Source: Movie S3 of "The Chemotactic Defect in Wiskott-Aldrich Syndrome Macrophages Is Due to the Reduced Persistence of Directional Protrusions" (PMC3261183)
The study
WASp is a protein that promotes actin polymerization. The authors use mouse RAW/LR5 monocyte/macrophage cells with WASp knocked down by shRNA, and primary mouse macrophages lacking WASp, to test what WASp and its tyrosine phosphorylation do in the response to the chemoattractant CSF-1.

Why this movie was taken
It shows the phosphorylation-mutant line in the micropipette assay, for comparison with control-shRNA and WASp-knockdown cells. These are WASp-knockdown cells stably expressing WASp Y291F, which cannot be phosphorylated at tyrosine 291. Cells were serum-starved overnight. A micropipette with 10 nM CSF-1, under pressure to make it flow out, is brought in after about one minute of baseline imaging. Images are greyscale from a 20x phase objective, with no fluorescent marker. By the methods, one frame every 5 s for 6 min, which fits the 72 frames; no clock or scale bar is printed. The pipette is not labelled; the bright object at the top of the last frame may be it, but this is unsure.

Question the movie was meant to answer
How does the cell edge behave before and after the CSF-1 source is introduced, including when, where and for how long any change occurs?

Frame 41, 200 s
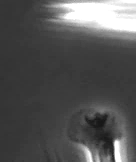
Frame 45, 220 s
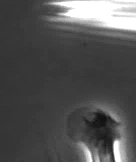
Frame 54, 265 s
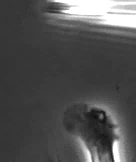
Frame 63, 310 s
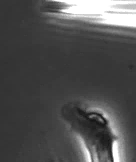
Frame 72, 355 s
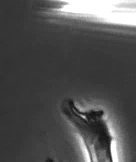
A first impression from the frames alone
A ruffle forms a ring, opens into a lens, then collapses into a slit with no visible vesicle. Seen: a bright centre opens in the dark ruffle at about 240 s and is ringed by 260-265 s. It widens to a dark-rimmed lens by 280-290 s, narrows from about 320 s, and by 340-355 s is a long slit running along the protrusion. No separate round phase-bright vesicle appears. Established: CSF-1 induces ruffles and macropinocytic cups in macrophages, and sealing a cup is a separate step from building it. Inference: this Y291F cell may build a cup-like ruffle that fails to seal. A groove between two moving folds would look similar, and one cell cannot link it to the mutation.

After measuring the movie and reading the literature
Ruffle ring opens and narrows, an ordinary cup
In one macrophage a membrane fold forms a bright-centred ring, stretches into a lens and thins to a slit, but similar loops appear and vanish in a cell with normal WASp levels and in a wild-type cell, and cup-like folds that disappear without leaving a vesicle are already known.

When CSF-1 reaches a macrophage, sheets of membrane rise as ruffles. Some curl into a ring and become a cup, and some cups seal to swallow fluid as a vesicle. The first reader saw a ring, a lens and a slit in one cell carrying WASp Y291F, and asked whether it builds cups that do not seal.

That question cannot be tested here: there is no fluid dye, membrane marker or depth, and the movie ends 15-20 s after the lens empties.

The ring itself is real, as one event in one cell. A bright point enclosed by the dark ruffle appears at 240 s (12 px), grows to 84-85 px by 285-300 s with its rim closed in projection, then thins. Background is steady. The ending needs correction. By 335-340 s the lens has nearly emptied from its right end. The slit at 355 s lies nearer the tip, has brightened again, and includes a second pocket that opened at 345 s. This counts against a simple collapse and fits a groove between two folds.

No round bright vesicle was found. Rounded bright bodies are plain in the knockdown cell of Movie S2, by eye and by detector, so they could have been seen, although the detector also fires on halo and on gaps between ruffles.

The loops are not special to the mutant. Of four other movies, two show a clear loop, one in a control-shRNA cell (S1) and one in a wild-type macrophage (S4), and in both it vanishes with no round body left in its place. The S4 loop rounds up as it fades, so it may have closed out of sight. With one event per genotype no rate can be compared. My best reading is an ordinary CSF-1 ruffle that curls into a cup-like fold and flattens (about 0.6); the main rival is a groove between folds (about 0.28).

The source paper plots ruffling index, and Y291F cells ruffle at 6 min much like controls (Figure 1D); it also scores protrusions and retraction. I found no description of rings, cups or vesicles in what I read. The Figure 2C kymograph may include the pocket, but I could not match it.

The nearest known result reports that many cups in RAW264 macrophages collapse without forming phase-bright vesicles; M-CSF cups lacking a PIP3 spike also disappear. What is left as new is only that one such event occurs in a Y291F cell. Whether the mutation alters sealing needs dye uptake in many cells, and this movie gives little reason to expect it.

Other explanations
(1) Groove between two folds, brightened by phase halo; about 0.28. For: parallel dark lines, tipward drift and re-brightening at 345-355 s; the halo outside is as bright as the lens. Against: rim closed with high contrast for about 100 s in 1 of 1 event. (2) A cup that sealed into something small, dim or out of focus, or that would seal after 355 s; about 0.1. For: lens nearly empties at 335-340 s, movie ends 15-20 s later. Against: no round body, although such bodies are detected in S2. (3) Y291F-specific failure to seal; about 0.02. Against: 2 of 2 clear loops in WASp-normal cells also vanish; 1 mutant event; no rates. S2 shows round bright bodies in a WASp-knockdown cell, which, if they are vesicles, argues that WASp is not needed for sealing. (4) Imaging artefact; negligible: smooth change over 24 frames, steady background, one jump only at pipette entry (frame 13).

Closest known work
PMC8203412 (opened), the nearest: in RAW264 macrophages many macropinocytic cups collapse with no phase-bright macropinosome (about 70% after photoactivated Rac1 is turned off), and it notes that a considerable number of circular ruffles in macrophages disappear this way under normal conditions. Same: RAW lineage, phase contrast, cup-like structure lost with no bright vesicle. Differs: optogenetic Rac1 or PMA, Rab10 tubules, no WASp mutant, no pipette. PMC4310286 (opened): M-CSF makes ruffles that become circular ruffles and then close; cups without a PIP3 spike could not close and disappeared. Same stimulus; bone-marrow macrophages, fluorescent probes. PMC8355319 (opened): with PI3K inhibited, ruffles appear to close then retract. PMC7616836 and PMC7614961: search hits only, not opened. Three searches on WASp with cups or macropinocytosis returned no report on Y291F and sealing. Left as new: only that one such event occurs in a Y291F cell.

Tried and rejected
Focus jump or splice: none in the window. Matching Figure 2C with eight kymograph lines: failed. Fixed-line kymograph shows lens (frames 57-65) and end slit (from frame 69) as two separate bright patches, which went against a simple collapse. Round-body detector is not specific: it also fires on halo in S1 (row 63 col 69, frames 48-51), on other pockets between ruffles in S4 (row 115 col 74, frames 45-53) and on the S5 gap (frames 8-12, saddle 123-162). I therefore use it only at the loop's own position and beside the eye. S2 tip pockets are small and brief, so S2 is no longer counted as a clear loop.

